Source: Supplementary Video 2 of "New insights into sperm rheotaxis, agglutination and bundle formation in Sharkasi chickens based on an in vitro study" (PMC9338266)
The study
The authors load freshly collected, diluted semen from Sharkasi (naked neck) roosters into a microfluidic channel, roughly modelling the size of the hen's sperm storage tubules, and watch how sperm behave in moving fluid. The channel is 200 µm wide, 20 µm high and 3.6 cm long; flow is driven by hydrostatic pressure, at a stated average of 33 ± 5 µm/s.

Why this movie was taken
It is one of two movies cited for sperm velocity and behaviour in flow. Semen was diluted 1:40 in Beltsville poultry extender. Single-panel, label-free phase contrast; the methods give an inverted microscope with a 40× objective and 30 frames/s for the motility videos, but the rate and playback speed of this file are not stated. No clock or scale bar is seen in the two frames supplied. In the first frame, a black outlined arrow at top left points right (possibly the flow direction, not explained) and a red arrow near the bottom points down at an object (meaning not explained).

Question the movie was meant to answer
How do sperm move and orient in the channel when fluid is flowing?

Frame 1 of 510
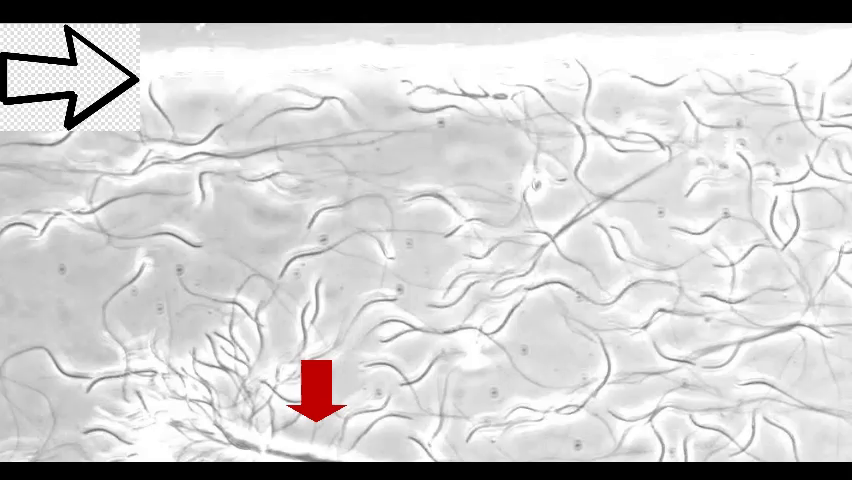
These are rooster sperm, long thread-like cells with a slender, gently curved head, a short midpiece packed with mitochondria and a long flagellum. Bending waves driven by axonemal dynein, powered by ATP, push each cell forward. In the hen, sperm are stored for days to weeks in narrow tubules, where holding position against outward fluid movement is thought to help retain them. This channel tests how swimming and flow combine: sperm could be carried downstream, or turn and swim upstream (rheotaxis). In other species, turning upstream is largely mechanical, because shear near a surface swings the tail downstream while the head stays close to the wall.

At the start the population is dense and only partly ordered. Many cells lie roughly along the channel, but others cross it or are sharply bent, and the heads, the thicker dark segments, do not all point the same way. Several neighbours overlap or run together in strands. Near the lower edge, by the red arrow, dozens of sperm fan out from a dark strand, probably stuck to or tangled with it, or agglutinated. The curved flagella fit active beating, but one still cannot separate live swimmers from passively carried or attached cells, or establish rheotaxis.

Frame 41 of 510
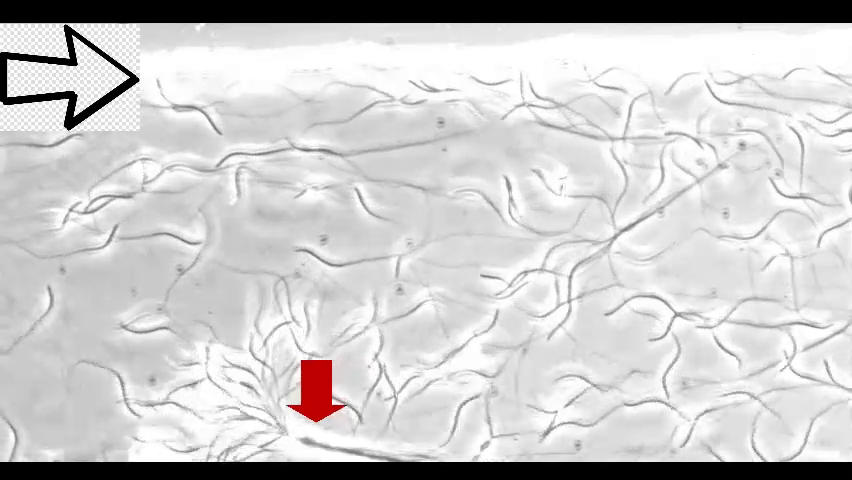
Many of these sperm are alive and beating, while the flow carries the tangles they belong to downstream. In the fan by the red arrow, the heads splay outward and sway from one side to the other, and their tails converge on the strand, so the cells are probably held by entangled or agglutinated flagella. Their thrust does not stop the strand moving: it slides steadily in the direction of the outlined arrow, as does the diagonal bundle mid-channel. Small specks stay fixed, so this is real transport and supports reading that arrow as flow direction.

Just above the fan, one sperm faces upstream with its tail trailing downstream, changing its bend yet barely changing position. It could be swimming about as fast as the local flow, or it could be tethered. A neighbour facing downstream also barely moves, more like attachment. Upstream turning is therefore plausible but unproven, since other free cells still point in mixed directions.

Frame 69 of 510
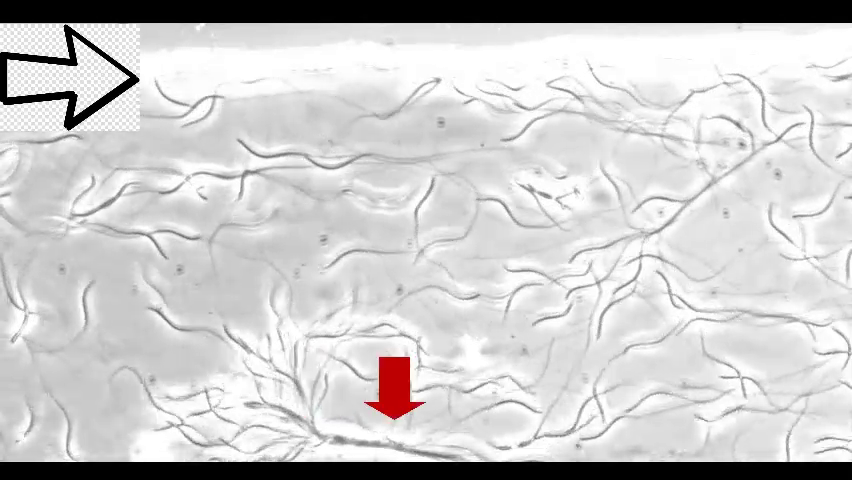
The tangles keep drifting downstream while their sperm go on beating, so neither the fan nor the diagonal bundle makes headway against the flow. The fan's strand and the bundle have shifted by similar small amounts past the fixed specks. The red arrow's sudden jump is only the marker being moved.

Most of the fan's heads now lean upstream and away from the strand, with their tails still converging on it, while a few cells arch downstream over the top. This would fit heads pulling upstream from a shared tail anchor, but drag on cells held at one end, or their swaying, could also produce the lean.

I need to revise the note on the upstream-facing sperm above the fan: it too has slid slightly downstream, head still upstream, flagellum changing shape. That argues against firm tethering to the glass. It is probably swimming more slowly than the flow, or held by its tail in the drifting network. Free cells elsewhere remain mixed in direction, so rheotaxis is still unproven.

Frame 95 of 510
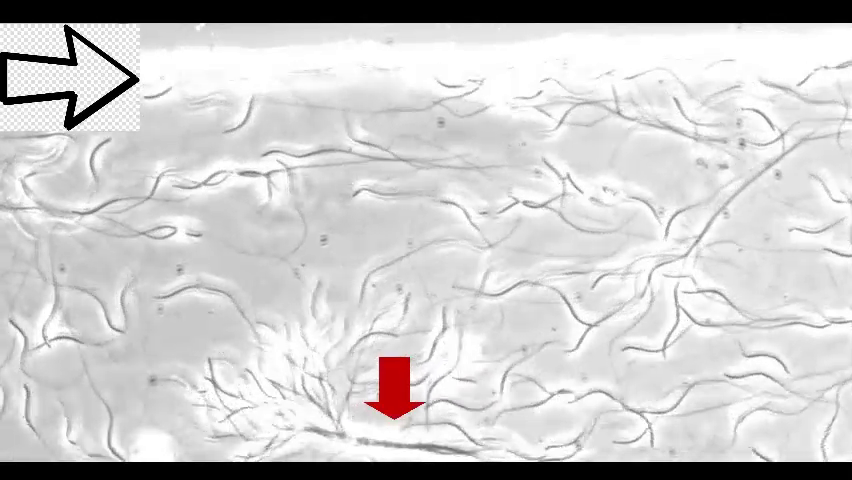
The sperm in the tangles are still beating against a shared anchor, and that anchor continues to move downstream. The fan's strand and the diagonal bundle both pass further along the fixed specks. The fan has opened into a fuller spray, with heads standing upright and others spread over its downstream side, which weakens my earlier idea of a mainly upstream pull. The bundle's lower end has splayed in the same way, its cells radiating from a common node. Thrust directed outward in many directions would largely cancel, which probably helps explain why the flow dominates.

Nearer the upstream end, two neighbouring sperm stay beside the same specks, one with its head upstream and the other with its head downstream, while beating flagella from other cells cross and loop over them. Thrust in opposite directions cannot hold both, so they are probably stuck to the glass, and their headings say little about the flow. Below them, other cells cross the channel or swing their heads.

Just above the fan, two sperm overlap and reorient, so I can no longer securely follow the single upstream-facing cell. One still faces upstream there, but population-wide rheotaxis is not evident.

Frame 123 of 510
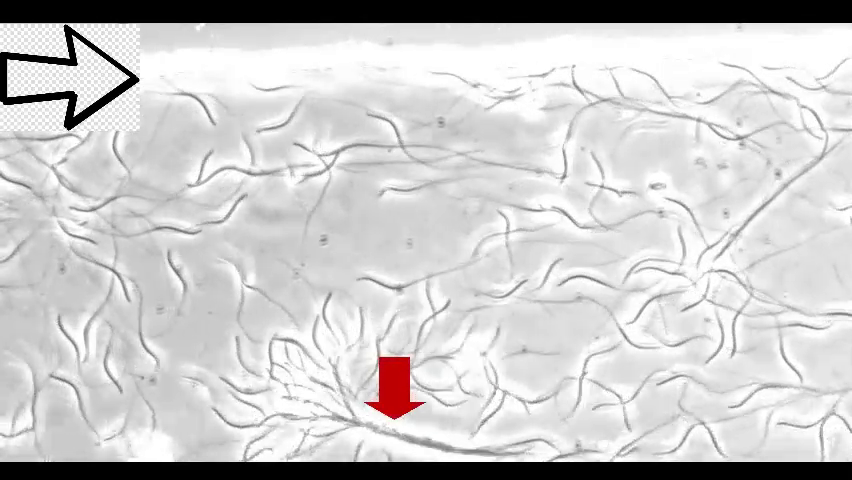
The flow carries all three tangles downstream together while their sperm keep beating. The fan's strand and the lower node of the diagonal bundle pass the fixed specks by similar amounts. The tangle at the upstream end has moved further into view and now shows tails converging on a node, with cells radiating downstream, across the channel and apparently upstream. It is drifting over the two stationary sperm described there, so their opposite headings should not be counted as part of the star. The cause of the clumping, whether agglutination, mucus or entanglement, cannot be told here, but ejaculated sperm of this breed are known to agglutinate into thread-like bundles with a coating on heads and tails (PMC9640612).

Below that node, several heads hang across the channel and swing as their flagella bend, again fitting live cells held by the tail. Between it and the fan, a sperm lying crosswise drifts downstream, reversing its curvature repeatedly without turning upstream. Beating alone has therefore not produced rheotaxis in this cell, though its faint tail may be tethered too.

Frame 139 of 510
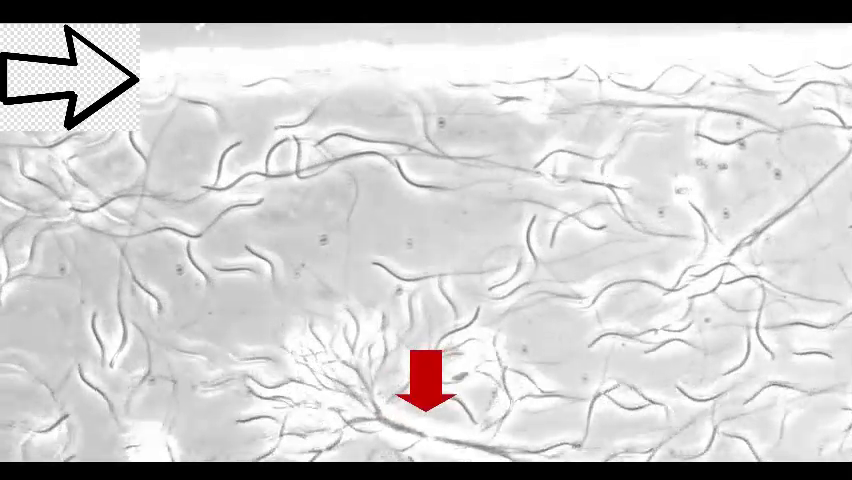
The sperm networks are still being carried downstream, and cells attached to them can point upstream without making headway. Just above the fan, one sperm keeps its head upstream and its tail trailing downstream while its bend reverses several times. It barely moves at first, then slips downstream. Its thrust may be partly offsetting the flow, but its long tail runs toward the diagonal bundle and could be caught there, so this orientation is not clean rheotaxis.

Several cells on the upstream side of the bundle's node now also lie nearly along the channel, apparently heads upstream, where the cluster looked more star-shaped before. Active swimming or drag on tail-held cells could align them.

In the fan, the tails still run together into one thick stalk, with heads splayed around it. At its upstream edge, faint flagella of swinging cells lead down toward the fan, strengthening the suspicion that crosswise cells there are tethered rather than free.

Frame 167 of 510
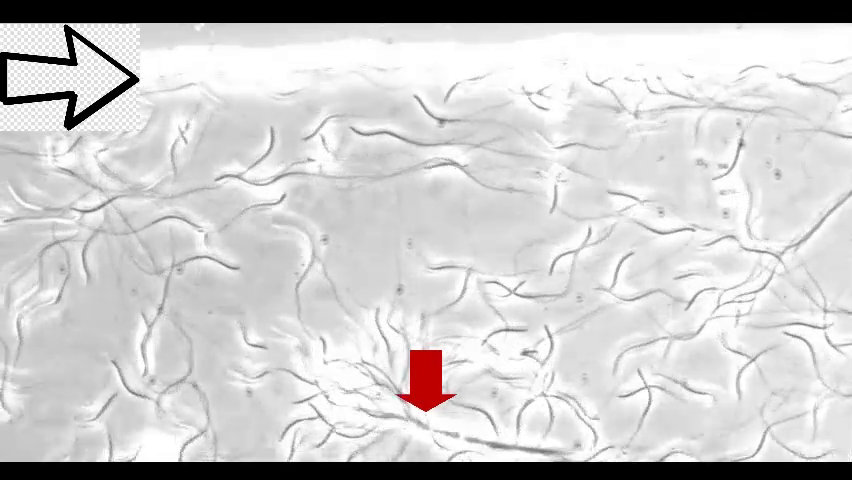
Tail attachment, more than flow alone, appears to set where many of these sperm point. Cells on the downstream side of the upstream tangle keep their heads downstream, while many on the upstream side of the diagonal bundle's node keep theirs upstream, with tails running back to it. Opposite headings in the same flow weaken rheotaxis as a sufficient explanation for the bundle's alignment.

Below the upstream node, one sperm swings from a crosswise position to point downstream while its tail still leads to the node. Its beating, perhaps with flow, pivots it about the anchor and does not turn it upstream. Nearer the fan, a cell that had lain along the channel swings across it, and its long tail now runs down toward the fan, making tethering there more likely.

All three tangles continue downstream past the fixed specks. The fan's spray looks flatter, with heads spread to both sides of the stalk, so the beating cells still produce no visible headway.

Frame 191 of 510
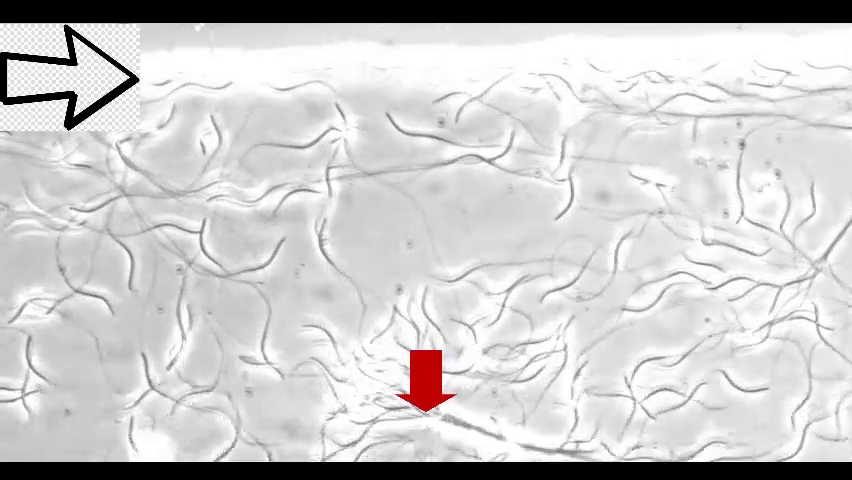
The sperm keep beating at full vigour, but bending changes where their heads point without carrying them against the flow. The cell below the upstream node that had swung to point downstream stays there, its head flicking repeatedly toward one side wall and then the other while its tail still leads back to the node. Nearby, another tail-held cell hangs across the channel and drifts downstream with the cluster.

The diagonal bundle has opened again: several cells now splay from its node toward the upper wall, while others still point upstream. The upstream alignment I described there was therefore at most partial and short-lived, which fits cells swinging on a shared anchor better than stable rheotaxis.

Nearer the upper wall, one sperm keeps its head upstream and its tail trailing downstream, yet slides steadily downstream. It probably either swims more slowly than the flow or is towed by its tail, which reaches neighbouring strands. Upstream orientation alone thus gives this cell no net progress.

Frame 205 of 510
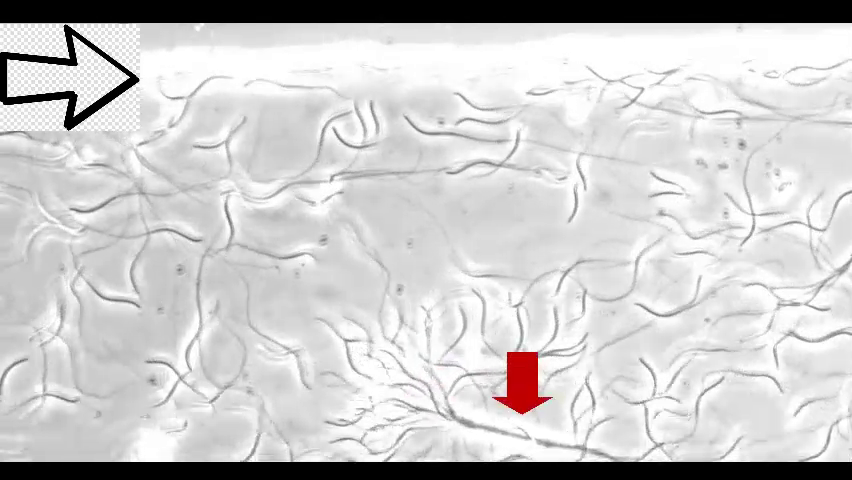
The sperm in the fan are pulling outward on a shared tail anchor while the flow carries that anchor downstream. With the marker moved aside, their flagella can be seen joining into finer strands and then one thick stalk. On the upstream side, heads lean upstream or toward the upper wall; on the other side, cells still stand crosswise and change their bend. Passive drag on cells behind a fixed anchor would tend to sweep their heads downstream, so thrust probably keeps the tails stretched upstream, though shear on a moving tangle could contribute. The stalk still slides downstream, so this is not successful upstream swimming.

The crosswise cell upstream of the fan bends its head back upstream while its tail stays directed into the fan, then fades, probably by tilting out of focus within the channel's depth. The upstream-facing sperm near the upper wall drifts about as far as the stalk, which fits towing but does not exclude slow swimming.

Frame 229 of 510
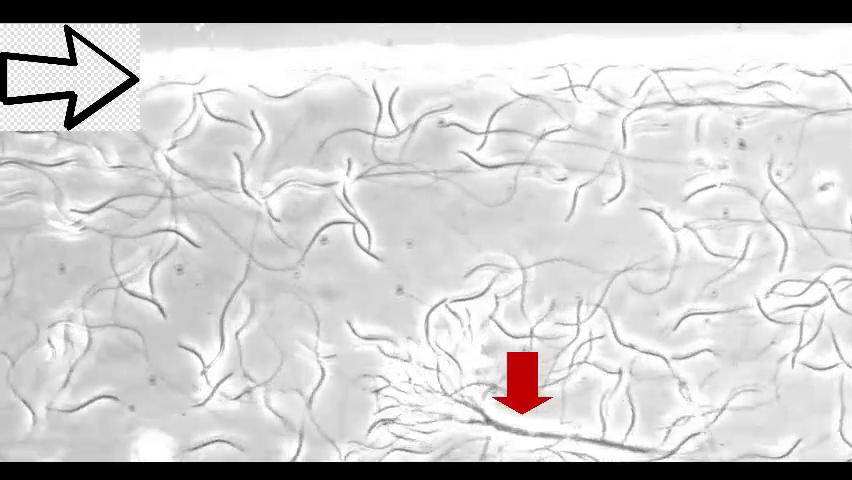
Tethered sperm are still beating hard, but their thrust goes into bending and pivoting on a moving anchor rather than swimming upstream. Below the upstream tangle, the downstream-facing cell flicks its head toward the upper wall and back several times, while its tail, still leading to the node, holds a deep bow. A neighbour whose tail also runs back toward the node swings its head between downstream and the lower wall. Another cell's flagellum keeps a hairpin loop that turns its front end upstream, yet the whole loop drifts downstream. These lasting bends probably reflect tail ends held in the network, with the freer head ends still swinging.

The fan's stalk slides past the fixed specks steadily, without visible slowing. Many heads on its upstream side still lean upstream, while cells above the stalk curl into arches. The upstream-facing sperm near the upper wall again moves downstream about as far as the stalk, favouring towing, though slow swimming remains possible.

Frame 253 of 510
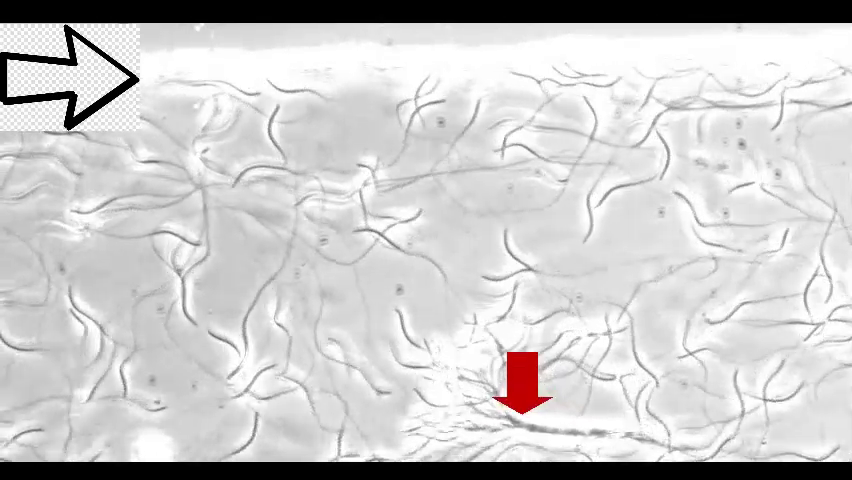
The upstream tangle now shows its organisation clearly: its sperm radiate from a shared tail node, so a cell's heading depends largely on which side of the node it is held. Tails converge there from cells that appear to point upstream, and from others facing downstream or hanging toward the lower wall. This strengthens the tethering explanation over a common turning response to flow. Not every cell lying over the star belongs to it: one sharp upstream-facing sperm and its downstream-facing neighbour stay beside their specks while the node moves on, so they are held to something fixed instead.

Between that tangle and the fan, one long sperm keeps its head toward the lower wall as its flagellum changes bend, and both ends drift downstream. Its faint tail leads up into the network. A neighbour closer to the fan swings its head from the lower wall to downstream, with its tail trailing upward, so its beating, perhaps with flow, pivots it away from upstream.

The fan's stalk slides downstream again and lies more nearly along the channel, while the arches above it have broken into separate swinging cells. The stalk's rotation probably reflects shear, uneven pull from its sperm, or both.

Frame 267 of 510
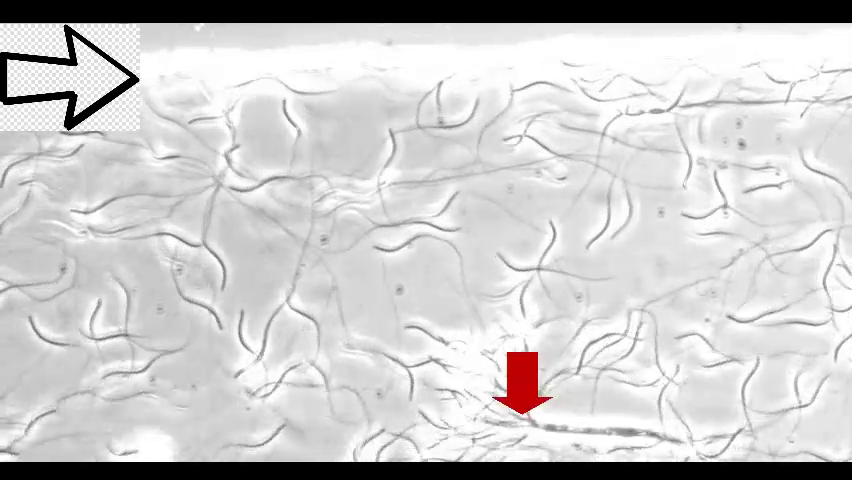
Even where a sperm seems aligned for upstream swimming, it still makes no headway. Just above the fan, one cell keeps its head upstream and its flagellum trailing downstream while the bend near its head reverses. Head and visible tail both slip downstream, about as far as the fan's stalk, so its beat is not visibly offsetting transport. It is either towed or swimming too weakly to matter.

Its neighbours show that this heading is not shared. One sperm crossing it swings its head, which points toward the upper wall, from an upstream to a downstream lean; another hangs toward the lower wall. All three meet at one crossing point, which may be a small tail tangle or merely overlap at different depths in the channel.

In the fan, upstream-side heads curl and sweep outward again, while several downstream-side cells come to lie nearly parallel, their heads away from the stalk. Crowding, shear or hydrodynamic coupling could align them, but their opposite heading again fits attachment better than rheotaxis.

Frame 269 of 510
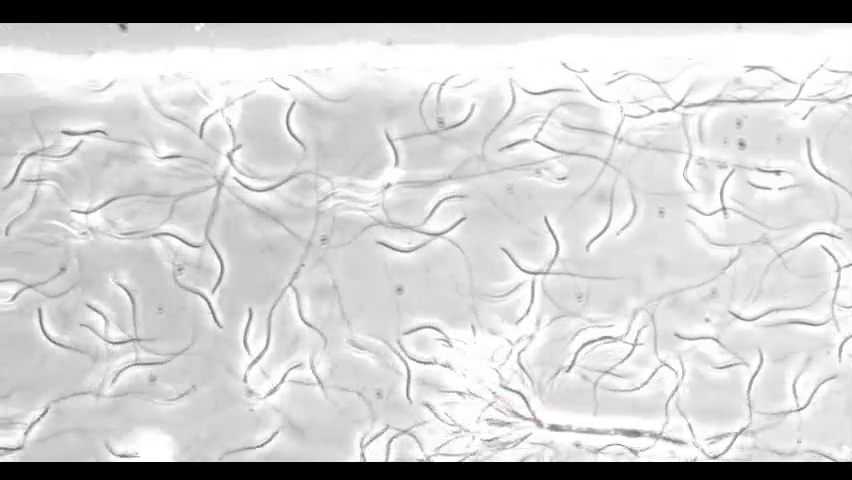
The sperm go on beating with their tails held, and nothing suggests that the flow or their response to it has changed. The loss of both arrows is only annotation, and the interval is too short for drift to show more than a slight slip of the fan's stalk.

The uncovered area supports the star-shaped organisation of the upstream tangle. On its upstream side, at least two sperm point upstream along the channel, and their long, faint tails can be followed back toward the node. Their heading could therefore come from pulling against a moving anchor, and need not be rheotaxis.

Just above the node, one sperm swings its head from upstream toward the lower wall. Its tail seems to run downstream toward the upper wall, so it may belong to another strand. Such a quick pivot fits active flagellar bending better than slow reorientation by shear. In the fan, flagella again visibly merge into the stalk while their heads splay outward.

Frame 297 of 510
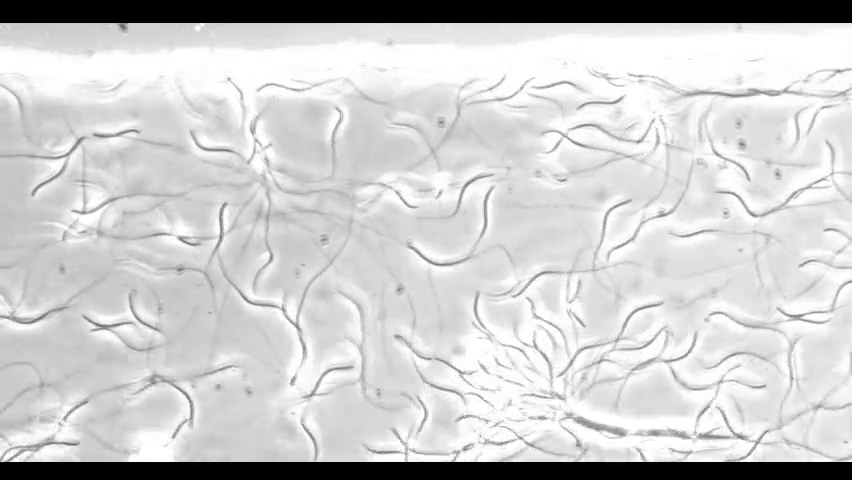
The sperm of the upstream tangle are being towed as a unit while each pivots on its held tail. One cell near the upper wall keeps its head upstream, with its faint tail leading toward the node, and both slide downstream past the fixed specks by similar amounts. This strengthens towing over slow, independent upstream swimming for that cell.

Below the node, a tail-held sperm swings against its neighbour, stays crossed with it for a while, curls its head end back upstream and then separates. Contact here therefore need not cause lasting adhesion, though it gives beating flagella chances to entangle. Beside them, another head turns toward the upper wall as a crossing cell points downstream and toward the lower wall, so heading still varies cell by cell.

The fan reopens into a broad spray, with heads pointing upstream, crosswise and downstream. Its stalk bows but keeps drifting, probably because the cells' uneven pulls and shear bend it without producing enough net upstream thrust.

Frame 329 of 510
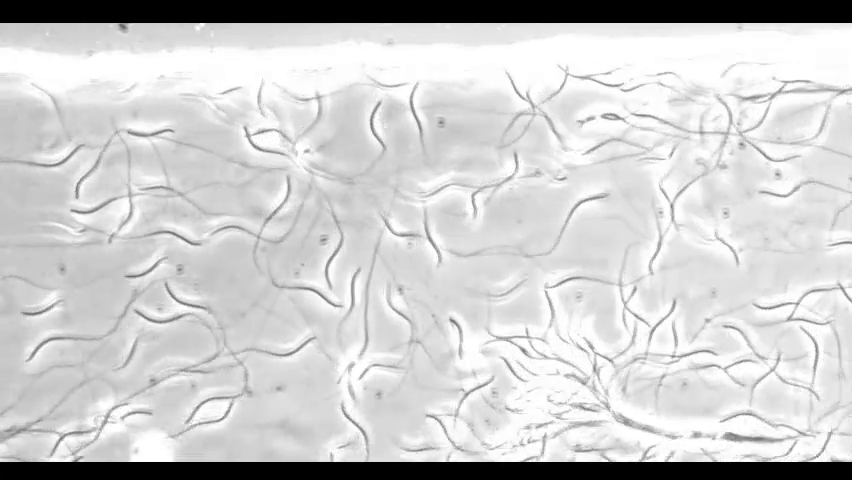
One sperm now makes real headway against the flow, though briefly. Between the upstream tangle and the fan it lies along the channel, head upstream and tail trailing. In about 19 frames its head and midpiece advance upstream past the fixed specks by roughly two-thirds of their own length, about 15 µm if that length is the 22 µm measured in this breed (PMC9640612), while the fan slides the other way. It then slips back only slightly. A neighbour whose flagellum had lain along its own moves off downstream, head first, well ahead of the tangles. Their beating probably drives both cells, in opposite directions, though straightening flagella or a push against each other could contribute.

Closer to the fan, another small network shows tail attachment overriding any common response to flow. Downstream of the two tail-held sperm that had crossed and parted, tails converge on a node. From it, heads point upstream or toward the upper wall, one downstream and one toward the lower wall, all in nearly the same flow, and they are carried along with the node by about as much as the fan. The cell pointing toward the lower wall pairs briefly with another in an eye-shaped loop, then crosses it.

The deeply bowed sperm below the upstream tangle still faces downstream, supporting a held tail. The fan spreads further toward the lower wall, and its bowed stalk keeps drifting, so outward thrust reshapes the tangle without holding it in place.

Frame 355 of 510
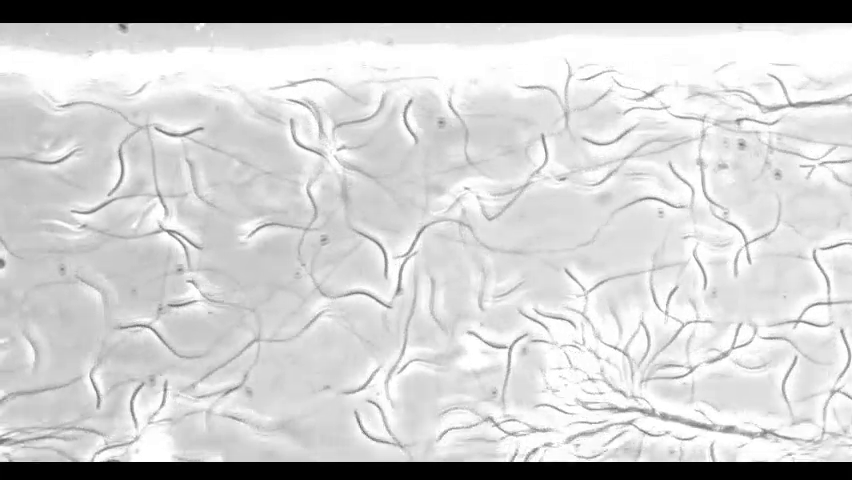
Sperm in this flow are now towed, stuck or, in at least one case, swimming hard enough to stay where they are. The upstream-facing sperm that had gained ground keeps its head near the same place for most of this stretch while the fan slides on, until crossing cells blur its identity. With its tail trailing downstream and its bends changing, thrust offsetting the flow is the likeliest explanation, though a caught tail is not excluded.

Other cells stay put by attachment. Near the upstream end, one sperm pointing upstream and one pointing downstream remain beside the same specks with almost no change of shape, as does a blurred cell just above the fan's upstream edge; they are probably stuck to the glass. A third cell at the upstream end keeps its place too but flexes, its head downstream and its tail leading upstream out of view, which fits an upstream tether.

Above the fan, a long downstream-facing sperm sends its head further than the fan's stalk moves. Its beat is probably adding to the flow, although straightening of its flagellum, or faster fluid at its depth, could contribute.

The eye-shaped pairing is gone, so it did not begin a stable tangle. The deeply bowed sperm's head now meets two others, perhaps only crossing them. The fan's stalk has straightened as its heads gathered and spread again, yet it keeps drifting.

